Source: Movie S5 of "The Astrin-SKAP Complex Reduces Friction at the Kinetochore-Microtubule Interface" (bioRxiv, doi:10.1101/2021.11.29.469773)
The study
The authors deplete SKAP by RNAi in human Rpe1 cells, film kinetochores in live metaphase cells, and use laser ablation to separate the behaviour of the two sister kinetochores, asking what mechanical role SKAP has where kinetochores attach to microtubules.

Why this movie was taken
It is the control example (control cells received luciferase siRNA) for the experiment in which one kinetochore of a sister pair is destroyed by laser in metaphase, so that the remaining sister can be followed alone. Kinetochores (GFP-CenpA) and centrioles (centrin1-GFP, used as the spindle pole marker) are both shown in grey, so both appear as bright spots in the same channel. Single panel, spinning disk confocal. The printed clock is in seconds, from -18 to 75, with ablation at time 0 (yellow arrow); one frame every 6 s before ablation and every 3 s after. Any arrows are the authors' annotations. Scale bar 10 µm.

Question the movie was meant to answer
How does the remaining sister kinetochore behave over time, relative to the centrioles, after its partner is ablated?

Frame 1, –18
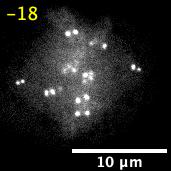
This is a control Rpe1 cell in metaphase, or very nearly so, with a bipolar spindle. Each pole is marked by a pair of centrin1-GFP centrioles, and the two poles lie about 12 µm apart, at the left and right edges of the cell. Between them, GFP-CenpA marks sister kinetochores. Most in-focus pairs lie near the spindle equator, aligned roughly along the pole-to-pole axis, as expected if sisters are attached to opposite poles. Several are about 0.8–1 µm apart, consistent with stretched centromeric chromatin, though only one optical plane is visible and many of the cell's kinetochores are out of focus. One pair sits well off the plate, about 3 µm from the left pole, with its sisters only about 0.65 µm apart. It may be late to congress or under less tension, but a tilt in depth would also shorten its apparent spacing.

From other work, each kinetochore grips the ends of a microtubule bundle (k-fiber) and moves poleward as those ends depolymerize and away as they grow, while its sister pulls back through the centromere. Destroying one sister removes that opposing pull, so the survivor's motion relative to the centrioles will report how its own attachment moves under reduced load. Here, 18 s before ablation, that linkage is still intact.

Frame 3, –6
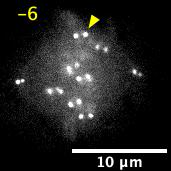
Before any cut, attached sister pairs are still moving along the spindle, and the pair chosen for ablation is caught travelling toward the right pole. Its leading sister, the one the arrow marks, comes about 0.6 µm closer to that pole in 12 s (roughly 3 µm/min), while the trailing sister moves about 0.4 µm away from the left pole. The centromere between them stretches from about 0.8 to 1.0 µm. The leader's k-fiber is probably depolymerizing and dragging its sister, whose own fiber must lengthen. The likely survivor is therefore the trailing sister, starting from a phase of movement away from its pole.

Pole-to-pole distance stays near 12.3 µm with only a slight tilt, and two neighbouring pairs shift in opposite directions, so this is not drift of the whole spindle. The off-plate pair also moves toward the equator, widening to about 1 µm, which favours late congression by a bioriented pair, although a nearby kinetochore blurs one sister.

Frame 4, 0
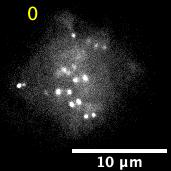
The laser has apparently destroyed the leading sister, so the trailing kinetochore no longer has its partner's k-fiber pulling against it. The targeted GFP-CenpA spot is gone, while its sister about 1 µm away persists, dimmer but distinct. Loss of signal alone cannot separate destruction from bleaching, so the survivor's later motion is the mechanical test. A faint haze near the cut could be residue or an out-of-focus kinetochore.

The survivor shows no clear poleward response yet. It shifts about 0.25 µm leftward, but kinetochores in mid-spindle shift similarly and the left pole itself moves, leaving it about 7.6 µm from that pole, as before. Its earlier movement away from the pole has at least paused.

The right centrioles fade to a haze, probably because the spindle tilted or focus changed. The same change probably hides the off-plate pair: a faint spot remains about 2.7 µm from the left pole, near its pole-side sister's place, while the sharp pair just beyond it, stretched to about 1.1 µm, is probably a neighbour that had been dim and is now in focus. The off-plate pair therefore did not leap toward the equator, and its congression stays unproven.

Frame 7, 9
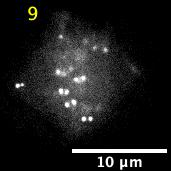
The surviving kinetochore now moves toward its own pole, as expected once its sister's k-fiber no longer pulls on it. It travels about 1.3 µm leftward, starting within 3 s of the cut, and even after allowing for the slight shift of the left centrioles, it ends about 6.7 µm from them instead of 7.6 µm. This favours true loss of the sister attachment over simple bleaching at time 0. In other cells too, irradiating one kinetochore sends the chromosome toward the undisturbed sister's pole (PMC5372006).

Elastic recoil of the stretched centromere may contribute, but the approach comes in similar steps of about 0.25–0.35 µm, with no fast first jump. Sustained movement probably requires the k-fiber tips to depolymerize while the kinetochore holds on. Its path runs mostly along the spindle axis rather than straight at the centrioles, perhaps following a curved outer k-fiber.

Intact pairs do not share this motion: one shifts left by only about 0.5 µm, while another's sisters converge from about 1.1 to 0.6 µm apart, probably normal breathing. Whole-spindle drift therefore cannot explain the survivor's full displacement.

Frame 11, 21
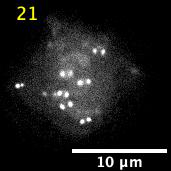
The surviving kinetochore keeps moving toward its own pole, now for about 20 s without a visible pause or reversal. Its distance from the left centrioles falls from about 6.7 to 5.3 µm, in steps of roughly 0.2–0.4 µm every 3 s. Elastic recoil alone should have run out by now, so the k-fiber is probably shortening, mostly at its kinetochore tips, while the kinetochore keeps its grip. Its path now bends in toward the pole, though most pairs also shift about 0.2–0.3 µm the same way, explaining a small part of this. The survivor becomes faint, probably leaving focus, so its last positions are less certain.

Intact pairs stay mid-spindle: two neighbouring pairs move about 0.5 µm toward opposite poles, each widening to nearly 0.9 µm, as opposed sister fibers would allow.

Two dim kinetochores, about 2.7 and 3.8 µm from the left pole, are probably the off-plate pair, out of focus. Faint spots have shown near these positions since about 6 s, so the pair seems to have stayed there rather than advancing to the equator, which weakens my congression reading.

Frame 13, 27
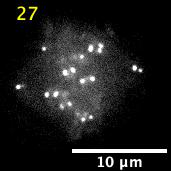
The surviving kinetochore continues toward its own pole, so its k-fiber keeps shortening with the kinetochore still attached and no opposing sister pulling back. It comes about 0.6 µm closer to the left centrioles in 6 s, from about 5.3 to 4.7 µm. That is close to its earlier rate, again with no pause or reversal. It is also sharp again, making its track more secure. Intact mid-spindle pairs shift slightly the opposite way, so this is not spindle drift.

The right centrioles have returned to focus, with the poles still about 12.4 µm apart. Their earlier fading was therefore optical, and the cut did not collapse the spindle.

One intact pair widens from about 0.85 to 1.0 µm, probably because its opposed k-fibers still stretch the centromere.

The off-plate pair also sharpens at the place where its dim spots had been, about 2.9 and 3.8 µm from the left pole. Its sisters are now about 0.9–1.1 µm apart rather than the 0.65 µm first seen, so it is probably bioriented, but it has made no net progress toward the equator.

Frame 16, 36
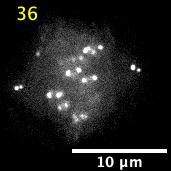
The surviving kinetochore still moves poleward on a shortening k-fiber, 36 s after losing its sister, and advances in every 3 s step. Its distance from the left centrioles falls from about 4.7 to 4.1 µm. That is roughly 0.2 µm per step, or about 4 µm/min, clearly slower than the 6–7 µm/min before. Chromosome-arm ejection forces, known from other work to push chromosomes away from poles (PMC5372006), could slow it, but it fades in and out of focus, so movement in depth could hide some travel. Persistent attachment during shortening is what a control kinetochore under reduced load should show.

Pole spacing holds near 12.5 µm, while intact mid-spindle pairs move slightly toward the opposite pole. In one, the leading sister moves about 0.6 µm and its partner only 0.3 µm, stretching the centromere from about 0.8 to 1.1 µm: probably one k-fiber pulling against another, the resistance the survivor lacks.

The off-plate pair moves about 0.4–0.5 µm away from the left pole, but this could be ordinary oscillation rather than congression.

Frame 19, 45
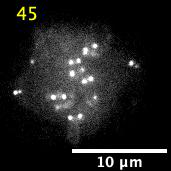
The surviving kinetochore remains coupled to a shortening k-fiber 45 s after ablation and keeps to its reduced pace. Its distance from the left centrioles falls from about 4.1 to 3.6 µm, roughly 0.15–0.2 µm in each 3 s step, or about 3.5 µm/min compared with 6–7 µm/min in the first 27 s. The steady steps strengthen the case for real slowing. Growing polar ejection force on the arms is a plausible brake, though movement in depth could still contribute.

The spindle also rotates by about 4°, carrying both poles with it, so only about half of the survivor's 1 µm displacement is approach to its pole. Pole spacing stays near 12.5 µm.

In one intact mid-spindle pair, sister spacing narrows progressively from about 1.05 to 0.7 µm as one sister moves back toward its partner, probably normal centromere breathing. The off-plate pair moves another 0.5 µm from the left pole while staying stretched. Nearly 1 µm over 18 s makes congression somewhat more plausible again, though oscillation remains possible.

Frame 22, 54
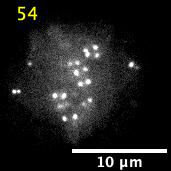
The surviving kinetochore keeps its grip on a k-fiber that still appears to be shortening, but its approach to the pole slows further. Its distance from the left centrioles falls from about 3.6 to 3.2 µm, or only 0.05–0.15 µm per 3 s step. That averages roughly 2 µm/min, with no reversal. Stronger polar ejection force, or a k-fiber whose tips now depolymerize more slowly, could explain this. The kinetochore is dimmer than intact ones but stays compact and fairly steady in brightness, so a large hidden movement in depth is less likely, though not excluded.

Pole spacing remains near 12.6 µm, so the slowing does not come from spindle collapse. Intact pairs still move as coupled units in opposite directions: one travels about 0.3–0.4 µm toward the right pole, while a neighbouring pair and the outermost pair move about 0.4–0.6 µm toward the left. This is probably ordinary oscillation driven by opposed k-fibers.

The off-plate pair moves about 0.2–0.3 µm farther from the left pole and then stops by 51–54 s, its sisters narrowing from about 1.05 to 0.9 µm, so sustained congression is now less certain.

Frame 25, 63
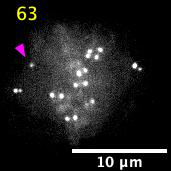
The surviving kinetochore has nearly stopped approaching its pole, 63 s after losing its sister. Its distance from the left centrioles falls only from about 3.2 to 3.0 µm in 9 s. It stalls in the first 3 s, then moves in steps of about 0.1 µm. Most of this small gain is a swing inward toward the spindle axis, so k-fiber shortening is now probably weak or balanced by ejection force on the arms. It does not fall back, suggesting that it stays attached. The authors' arrowhead points at it here; they use it to mark the switch to movement away from the pole, although up to this frame I see a stall and no retreat.

The off-plate pair reverses, moving steadily about 0.4 µm back toward the left pole with its sisters still about 1 µm apart. My congression reading was therefore premature; oscillation of a bioriented pair fits better. In a mid-spindle pair also moving left, the leading sister outpaces its partner, stretching the centromere from about 0.8 to 0.95 µm. Opposed k-fibers still act there, and pole spacing holds near 12.7 µm.

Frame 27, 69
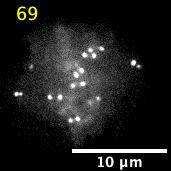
The surviving kinetochore reaches its closest approach to the pole and appears to begin turning back, so its k-fiber has probably stopped shortening, with ejection force on the chromosome arms balancing or now exceeding the remaining pull. Its spacing from the left centrioles is about 3.0, 3.0 and then 3.2 µm. The last rise is small, but larger than the scatter of its track up to now. The spot also dims, so one step alone makes this a provisional turn. Up to 66 s the survivor swings along with the left pole as the spindle rotates, which fits continued attachment but cannot prove it; in the last 3 s it moves slightly back while the pole keeps going.

Intact pairs keep oscillating, so kinetochore motility has not stopped cell-wide. The off-plate pair's leading sister comes about 0.3 µm closer to the left pole, with the pair still about 1.1 µm apart, further favouring oscillation over congression. One pair on the far side of the equator heads toward the right pole and stretches from about 0.7 to 0.9 µm, probably because its leading k-fiber pulls against the trailing one. Pole spacing holds near 12.7 µm.

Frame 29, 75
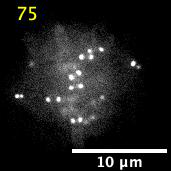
The surviving kinetochore is now clearly moving away from its pole, so its long poleward run has ended in a reversal. Its distance from the left centrioles rises from about 3.2 to 3.6 µm in two similar steps, continuing the turn that began after 66 s, at roughly 4 µm/min. The survivor is sharp at 72 s, when it is already about 3.4 µm away, so fading alone does not create the retreat; it fades again only in the last frame. About half of the added distance comes from the pole drifting one way and half from the survivor moving the other. Relative to the spindle, the survivor lies well off-axis and moves almost straight away from the centrioles. That fits ejection force on the chromosome arms pushing it out, known from other work to depend on Kid and Kif4A (PMC5372006), probably while its k-fiber switches to growth. Neither is labelled here, and detachment is not excluded.

Intact pairs keep oscillating. One mid-spindle pair heads toward the left pole with its leading sister ahead, stretching from about 0.7 to 0.85 µm, while the outermost pair moves the opposite way. Pole spacing holds near 12.7 µm.

Overall, losing its sister let this control kinetochore travel poleward promptly, from about 7.6 to 3.0 µm, before slowing and turning back.

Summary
In this control metaphase cell, k-fibers from opposite poles hold sister kinetochores in tension and each restrains the other. From –18 to –6 s the pair later targeted moved toward the right pole and stretched from about 0.8 to 1.0 µm. Its leading sister disappeared at 0 s, and within 3 s the trailing sister was heading for its own pole. The survivor closed from about 7.6 to 4.7 µm from the left centrioles by 27 s, at 6–7 µm/min. It was probably holding on as its k-fiber depolymerized. It then slowed to about 3.5–4 µm/min from 27 to 45 s and about 2 µm/min by 54 s, and came closest, about 3.0 µm, at 63–66 s. It then reversed, reaching about 3.6 µm by 75 s at roughly 4 µm/min, probably pushed by ejection force on the chromosome arms as its k-fiber regrew. Intact pairs kept oscillating and stretching. Pole spacing held near 12.3–12.8 µm while the spindle rotated a net 8°, so neither collapse nor drift explains the run.

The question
After its partner is ablated, the remaining sister moves poleward within seconds. It continues without visible reversal for about a minute, slowing as it nears the centrioles, then turns and moves away. The movie answers the poleward part clearly for this one kinetochore: the frames at 0, 9, 21, 27 and 36 s show it, while intact pairs stay mid-spindle. It shows the turn well too: distance rises in all three steps after 66 s, well beyond tracking error, and the spot is sharp at 66 and 72 s. The authors' arrowhead at 63 s marks the switch. The retreat is followed for only 9 s, in one plane, so its full extent is unknown. Continued attachment and k-fiber growth are inferred, since microtubules are unlabelled. One control cannot reveal SKAP's role, which needs the depleted cells.

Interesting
1. The survivor stalls about 3 µm from its pole, then moves almost straight away from the centrioles. Ejection force, which in human cells depends on Kid and Kif4A (PMC5372006), may balance and then beat the k-fiber's pull, or the fiber may switch to growth. The slowing and reversal are fairly certain, the cause less so. Volumetric imaging after Kid/KIF4A depletion, or after cutting the chromosome arms, would test this.

2. Its path starts mostly along the spindle axis, then bends inward, from about 4.5 µm off-axis at 9 s to 2.5 µm at 54 s. A curved k-fiber may guide it, perhaps held by bridging microtubules, which help other spindles take a curved shape (PMC4728446). The bend is fairly certain, the mechanism a guess. Tubulin labelling and PRC1 depletion would test it.

3. A pair far off the plate stays stretched to about 0.8–1.1 µm from 24 to 75 s. Its pole-side sister moves out from about 2.9 to 4.1 µm from the left pole by 51 s, then back to 3.1 µm. It may be bioriented yet held far off-centre by unequal forces. It is probably the early off-plate pair, since dim spots stay near its place while it is out of focus. Longer three-dimensional tracking, then ablating one sister, would test biorientation.

